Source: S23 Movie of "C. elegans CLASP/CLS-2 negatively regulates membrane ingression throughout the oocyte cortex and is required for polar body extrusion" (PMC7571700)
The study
The authors use live spinning disk confocal imaging of C. elegans oocytes in meiosis I to ask how meiotic spindle structure, the contractile ring and the oocyte cortex relate to polar body extrusion. They compare control oocytes with oocytes lacking CLASP/CLS-2, kinesin-12/KLP-18 or katanin/MEI-1.

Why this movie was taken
It is the control reference for the cortical actomyosin cytoskeleton. Three separate control oocytes, imaged ex utero (cut out of the adult worm), are shown side by side. Green is NMY-2::GFP, the heavy chain of non-muscle myosin II; magenta is mCherry::H2B, a histone marking chromosomes. Signal from neighbouring material can appear outside the oocytes. Z-stacks were taken at 1 µm spacing, with an image every 10 s according to the methods; the frames are probably maximum projections, though the caption does not say so. Playback is 5 frames per second. There is no printed clock or scale bar.

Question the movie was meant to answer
How is non-muscle myosin distributed across the cortex of control oocytes during meiosis I, and does this change over time?

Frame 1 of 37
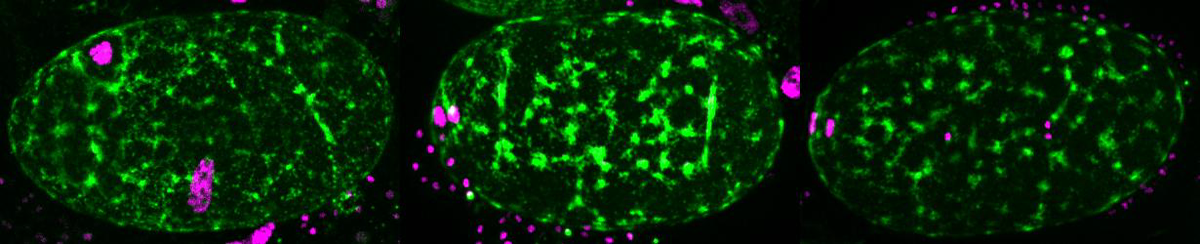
Each panel holds one fertilization-stage C. elegans oocyte dividing very unequally: a small acentrosomal spindle at the cortex must send half of the homologous chromosomes into a tiny polar body. From other work, NMY-2 foci already cover the whole cortex just before and during extrusion and dissipate in anaphase B, and the contractile ring forms within this larger network, which also makes shallow ingressions all over the oocyte (PMC10569601). Global contraction probably pressurizes the cytoplasm and helps push the membrane out through the ring. These controls ask how that cortical myosin is distributed and whether it changes as meiosis I proceeds.

The three oocytes are probably already contractile but not obviously synchronous. In the middle and right oocytes, H2B marks two separated sets at one end, the outer against the cortex, so homologs have parted in anaphase I. The left oocyte shows one compact, lobed cluster near the cortex, either before separation or with the spindle viewed end-on. NMY-2 gathers in patches over all three cortices, strongest in the middle oocyte; long linear bands in the left and middle probably mark furrows. The close-up shows little myosin immediately around the left chromosomes, with foci nearby but no clear ring yet. Small H2B dots outside are probably sperm, and the elongated speckled nucleus probably belongs to an overlying somatic cell.

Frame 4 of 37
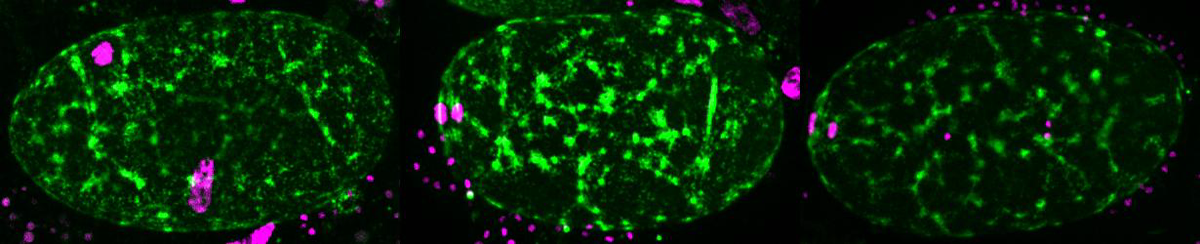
The oocyte cortex is turning over its contractile network within tens of seconds, while myosin remains spread over the whole surface. Across roughly 30 s in the middle oocyte, a branched NMY-2 cluster pulls into a rounder clump, while others lose material, split or shift between neighbours. Myosin filaments probably gather actin locally while other foci disassemble, a pulsatile behaviour known from the C. elegans zygote cortex, although cortical flow could also move patches. The long band far from the chromosomes in this oocyte persists, whereas the one nearer them breaks into segments, so furrow-like assemblies differ in stability. In the right oocyte, patches become linked into thin strands.

In the middle and right oocytes, the homolog sets edge slightly farther apart, more clearly in the right, consistent with continuing anaphase spindle elongation. The left oocyte's chromosomes remain in one compact cluster. No closing ring is evident yet between the separated sets.

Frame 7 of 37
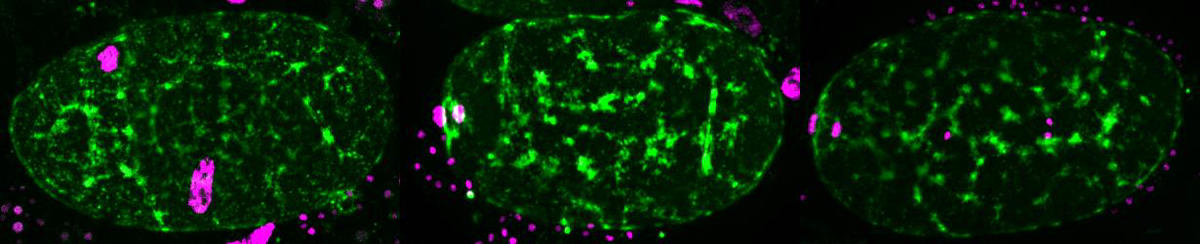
The middle oocyte is probably assembling its contractile ring. The cortical NMY-2 line that crossed the outer homolog set has brightened and now lies at that set's inner face, extending to one side along the division plane. The outer set has hardly moved, so the cortex itself is probably being drawn inward past it, which would leave those chromosomes outside. A ring seen edge-on would look like this, though a nearby furrow in projection could too, and closure is not yet evident. The homolog sets also move slightly farther apart here and in the right oocyte, so anaphase elongation and local myosin build-up overlap.

Across the rest of the middle cortex, myosin falls by about a fifth in 30 s while the division site brightens, but the patches show no net drift toward the spindle, so this looks like local turnover, with some bleaching, rather than flow. Neighbouring clusters join into a branched assembly within 10-20 s and then break up, while the long distant band thins centrally and connects through fine strands to a clump at its end. This probably reflects filament recruitment, contraction and disassembly along a furrow. Patches in the right oocyte form a loose chain; the left reshapes its bands into an arc, its chromosomes still clustered.

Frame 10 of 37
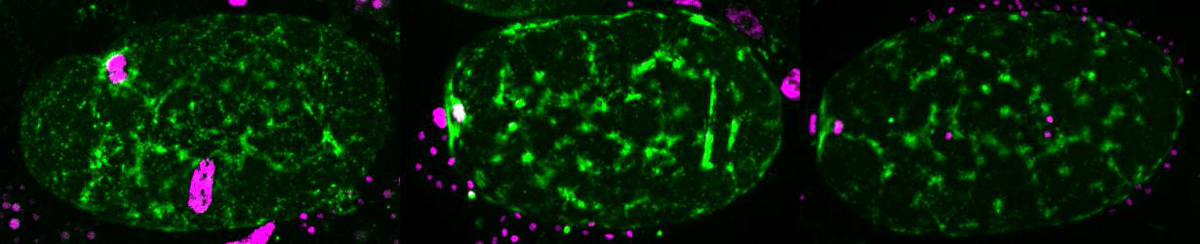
All three oocytes now concentrate myosin where the polar body will be cut off. In the left oocyte, NMY-2 gathers loosely around the chromosome cluster, then draws in and brightens until it hugs most of its edge. This is probably an early contractile ring seen along the spindle axis, favouring the end-on reading of the single cluster, which becomes notched. The cell surface beside it indents while the neighbouring pole retracts and rounds up, so cortical tension is probably deforming the whole cell; this dent is much larger than the ring itself.

In the right oocyte, a thin NMY-2 band builds between the homolog sets and along one side, resembling the middle oocyte's band, which persists and strengthens. Both look like rings seen edge-on, though neither has visibly closed.

Global myosin remains active: the middle oocyte strengthens a second band parallel to its long distant furrow, while the right oocyte's linked patches break into smaller foci.

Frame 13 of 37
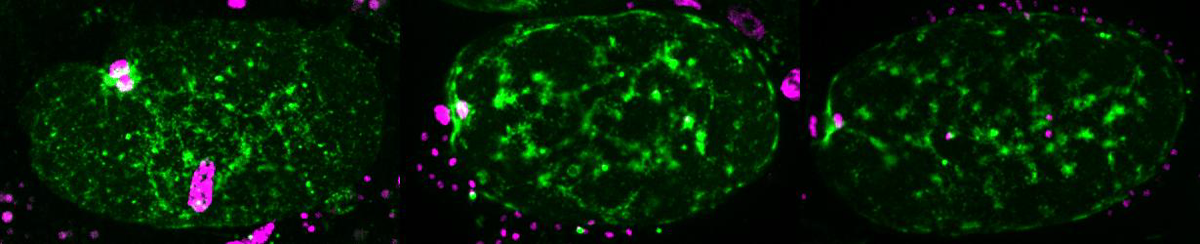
The contractile rings are probably drawing inward. In the left oocyte, the notched chromosome cluster resolves into an outer and an inner lobe, with NMY-2 flanking the narrowing between them and overlapping both, as expected if a tilted ring lies between homolog sets. Continuing anaphase separation or spindle rotation could reveal the two sets, so the earlier end-on view now looks oblique at most. The adjacent surface stays deeply indented and the nearby pole stays rounded without retracting much further, so cortical tension is holding this deformation.

In the right oocyte, the straight band between the sets becomes a wedge pointing toward the inner chromosomes and reaches about two-thirds of the way to them while the gap between the sets hardly changes, suggesting the ring is carrying membrane inward. The middle oocyte's band also shifts slightly toward its inner set. Closure is not yet clear in either.

Elsewhere, the middle oocyte loses its long distant furrow band within about 30 s: it thins, bends and leaves clumps, probably as the furrow relaxes. Left cortical strands likewise disperse into smaller foci, but myosin remains widespread.

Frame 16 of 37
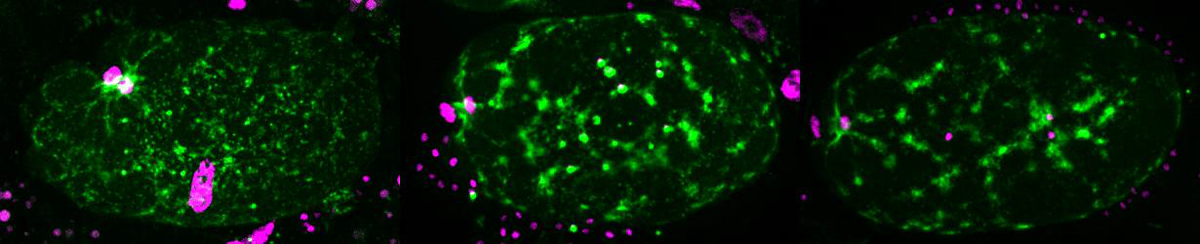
The ring zones are moving deeper into the oocytes. In the middle and right oocytes, the inner homolog set shifts inward and the NMY-2 between the sets goes with it; the outer sets follow by a smaller distance. The right oocyte's wedge narrows to an apex against its inner set, while the middle oocyte's band bends inward. This suggests that membrane is being drawn in as a funnel, though neither ring has clearly closed. In the left oocyte, the two sets separate further and myosin strands radiate from the bright zone between them, probably cortex aligned by the ring's pull. Its retracted pole does not recover; it begins to divide into lobes, with faint surface bulging beyond NMY-2 arcs.

The oocytes also form compact NMY-2 discs about the size of a large cortical focus, many in the middle and smaller or fewer in the left and right. Some begin as miniature rings and fill within 10-20 s. Several middle discs also give mCherry signal, offset in the same direction and by nearly the same amount each time, so it probably coincides with the disc rather than marking one edge; it could be real material or bleed-through from very bright GFP. The discs may be myosin closing around vesicles: cortical granules spread under the cortex undergo exocytosis in mid-anaphase I (PMC13245919). Small pinching blebs remain possible. Larger clusters elsewhere keep breaking up, while the right oocyte's patches coalesce into short bands.

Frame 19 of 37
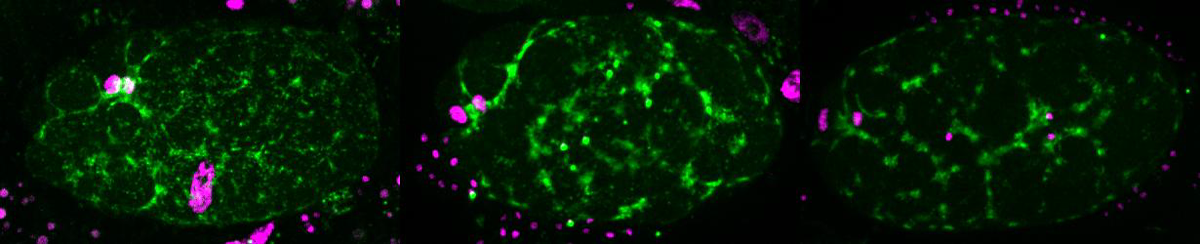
The oocyte cortex is reorganizing from scattered patches into fewer, longer contractile lines, several of which connect to the polar body site. In the middle oocyte, NMY-2 fragments fuse within about 20 s into a continuous cable running from the inner homolog set around a rounded lobe, and the adjacent surface pulls in. The left oocyte's strands bend into arcs around myosin-poor domains, and a long strand reaches the nearby pole. These lines are probably furrows under tension, with weaker cortex bulging between them.

In the middle oocyte, both homolog sets move inward by about the same distance, so the whole division site is being drawn in. In the right oocyte both also move inward, but the inner set goes farther and the gap keeps widening, so displacement of the site adds to continuing separation. The right oocyte's wedge loses its sharp apex and splays into branches, so closure remains unproven; a new furrow-like band extends from its central network, while cortical myosin as a whole falls there by more than a third in 30 s.

The middle oocyte's compact discs shrink or vanish and most lose their mCherry signal, so these are short-lived structures, as larger patches nearby also fade.

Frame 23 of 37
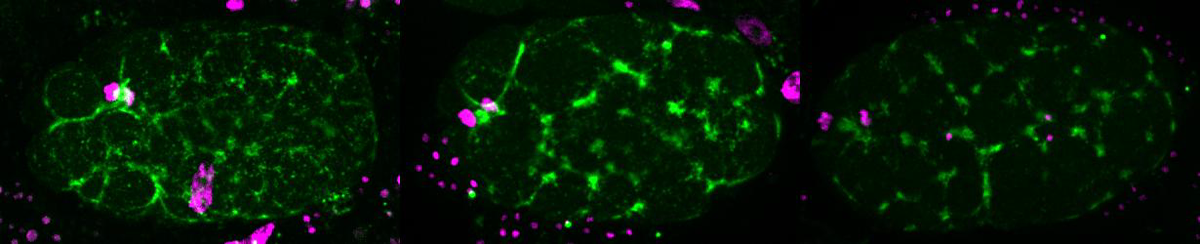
The oocyte cortex is settling into rounded, myosin-poor domains bounded by stronger contractile lines. In the left oocyte, NMY-2 arcs nearly encircle two lobes, and a strand from the polar body site to the pole becomes one continuous line, probably a furrow with softer cortex bulging beside it. The middle oocyte's cable straightens into a short bar and thins where it met the division site, so that link was temporary. The right oocyte keeps its furrow band while the network it branched from breaks up.

At the division sites, the middle oocyte draws both homolog sets inward together, with NMY-2 now a compact mass between them, consistent with a narrowing ring. In the right oocyte the inner set alone moves deeper, and myosin between the sets is a broad patch; closure is unproven in both.

The middle oocyte's compact discs are gone, replaced by bars and spiky patches. One patch fills in from a small open cluster, so ring-like assembly need not end as a disc.

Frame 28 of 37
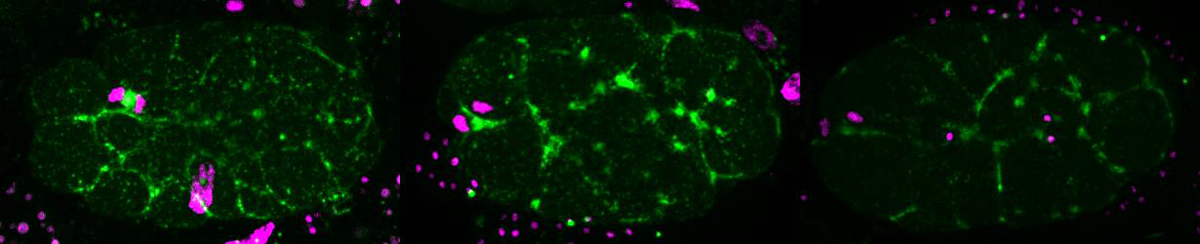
The three oocytes are shifting from many small contractile foci to a sparser network of furrow-like lines, while the fall in cortical myosin already under way continues. In the left oocyte, new NMY-2 lines spread over much of the cortex and outline further rounded domains, then weaken with the arcs and polar strand within about 20-30 s. In the right oocyte, patches align within about 30 s into thin lines between myosin-poor domains. The middle oocyte chains its patches into a branched line, while the short bar left from its cable fades away. Its far pole swells into lobes edged by NMY-2 arcs, with a notch between them, as expected if softer cortex bulges between furrows. Declining RhoA activity could explain the weakening, and bleaching probably contributes.

The division sites diverge. The left oocyte gathers NMY-2 into a compact mass squarely between its homolog sets, consistent with a ring near closure. In the right oocyte, the inner set moves back toward the outer one and the myosin becomes a thin line running past it into the cell. The outer set's H2B also dims to about a third, so this site may be tilting out of the imaged planes, and the fainter myosin there cannot be read as loss. The middle oocyte's sets also move slightly back outward, so their inward displacement was partly reversible.

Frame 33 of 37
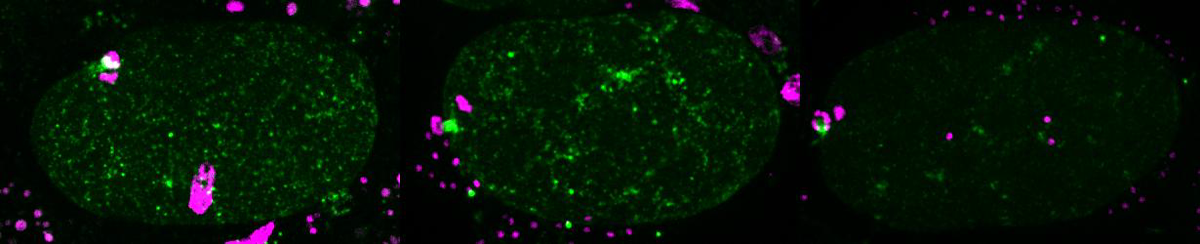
The oocytes are switching off global cortical contractility while keeping myosin at the polar body site. In the left oocyte, NMY-2 lines break into beads within 10-20 s and then disperse into fine puncta. The right oocyte's lines fade over about 30 s, and the middle loses most clusters more slowly, keeping a central patch. Furrows and lobes vanish as each cell relaxes to a smooth oval, probably because RhoA activity falls and filaments disassemble. Cortical patch signal drops by about half or more in 50 s while signal in neighbouring tissue hardly changes, and bleaching would not reshape the cells, so the fall is mostly real.

As tension drops, the division sites return to the surface and the outer homolog sets lie at or beyond the oocyte outlines, consistent with polar bodies forming. The middle oocyte keeps a compact NMY-2 plug between its sets. In the right oocyte, the dim outer set brightens and opens into a ring of chromosomes with NMY-2 at its centre, as if the set has turned toward the viewer and come back into the imaged planes; this cannot show fresh recruitment. NMY-2 overlaps the outer set in the left oocyte too. Some may enter the polar bodies, but projection could give the same picture; membrane scission cannot be seen here.

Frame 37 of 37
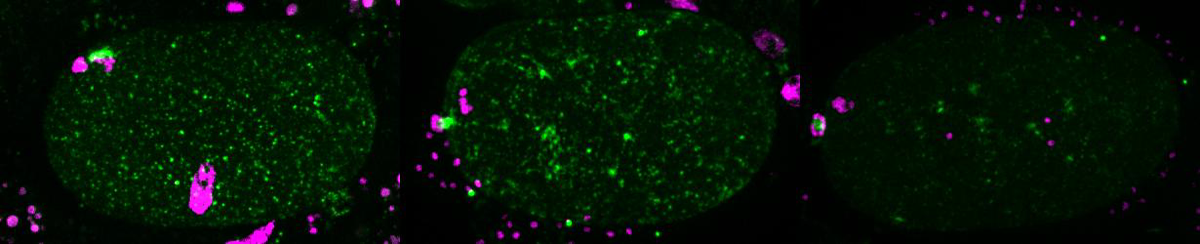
The oocytes stay relaxed and smooth while myosin is held at the polar body site. In the middle oocyte, the last large central NMY-2 patch breaks up and only small clusters form elsewhere. Faint clusters also return in the right oocyte, and cortical puncta strengthen slightly in the left, yet no furrows follow, so turnover continues at low contractility.

In the left oocyte, the pole next to the division site draws in a little as the cell finishes rounding. The homolog sets swing around each other and end up side by side near the cortex. NMY-2 spreads into a cap beside one set, while the other separates as a compact mass. The polar body may be tilting, or the oocyte rolling, so which set stays inside is uncertain. The right oocyte's outer set still encloses NMY-2, and the middle keeps its plug between the sets.

The middle and right inner sets loosen into lobes, perhaps preparing for meiosis II. Across the movie, myosin passes from cortex-wide patches to furrow lines to fine puncta, persisting at the division site; scission remains unseen.

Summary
Each oocyte must discard half its homologous chromosomes into a tiny polar body. From other work, NMY-2 foci cover the whole cortex just before and during extrusion and dissipate in anaphase B, while the contractile ring forms within this network (PMC10569601). Times assume 10 s per frame, and the three oocytes are not exactly synchronous. At 0 s, NMY-2 lies in patches and a few furrow-like bands over all three cortices, with homologs already parted in two oocytes. By 60-90 s, myosin builds around the left chromosomes, and in the other two a cortical line moves inward from the outer set to lie between the sets, probably a ring. At 120-220 s, the middle and right division sites move inward, while patches elsewhere merge and break up within tens of seconds. By 220-270 s, contractile lines surround myosin-poor, sometimes bulging domains. By about 320 s, most lines have dispersed, the cells have smoothed and the division sites have returned outward. At 360 s, myosin persists at these sites, consistent with polar body formation, but membrane scission is not visible.

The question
NMY-2 is distributed across the whole cortex, not confined to the spindle, and its pattern changes. It begins as patches with a few long bands (frame 1), concentrates additionally at the division site (frames 7-16), reorganizes elsewhere into sparser furrow-like lines (frames 19-28), then falls to fine puncta or faint clusters while persisting at the polar body site (frames 33-37). Cortical patch signal declines from early on, by roughly half to four-fifths by frame 28, with partial rebounds in the right oocyte, then drops by half or more again by frame 33. Signal in some neighbouring tissue also falls during the first 150 s, so bleaching may contribute early; it changes little during the late drop, when the cells also smooth, so that loss is mostly real. All three oocytes follow this trend, though patch size, brightness and timing differ. The movie answers the question clearly for the cortex-wide pattern and its change from anaphase I onward. It answers only partly for all of meiosis I: earlier stages are missing, projection obscures ring closure, and the right division site dims and returns with its chromosomes, probably leaving and re-entering the imaged planes.

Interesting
1. Before relaxing, the cortex resolves into contractile lines around myosin-poor domains (frames 19-28). Furrows may concentrate myosin while softer cortex bulges between them. A separate control oocyte with a membrane marker forms furrows and bulging lobes in anaphase and then smooths, which fits. I am confident of the pattern, less so of the mechanics. Imaging membrane and a RhoA sensor together, then laser-cutting lines, would test whether they are furrows under tension.

2. Compact NMY-2 discs, some starting as tiny rings, appear in all three oocytes from about frame 10 and are most conspicuous in the middle one, where they are gone by frame 23. They could be myosin closing around cortical granules, which undergo exocytosis in mid-anaphase I (PMC13245919), or pinching blebs. The mCherry signal on several middle discs has a constant offset, so it is probably not a true edge, and bleed-through is not excluded. Confidence is fair in the discs, low in their identity. Imaging NMY-2 with a granule cargo marker, and swapping fluorophores, would help.

3. The division site moves inward, then outward as global contractility falls (frames 16-33). Ring pull may draw the site in, with cortical relaxation releasing it. The movement is fairly clear, and the membrane-marked control shows the same in-and-out path, but the cause is uncertain. Three-dimensional membrane tracking while acutely reducing global or ring myosin would separate them.

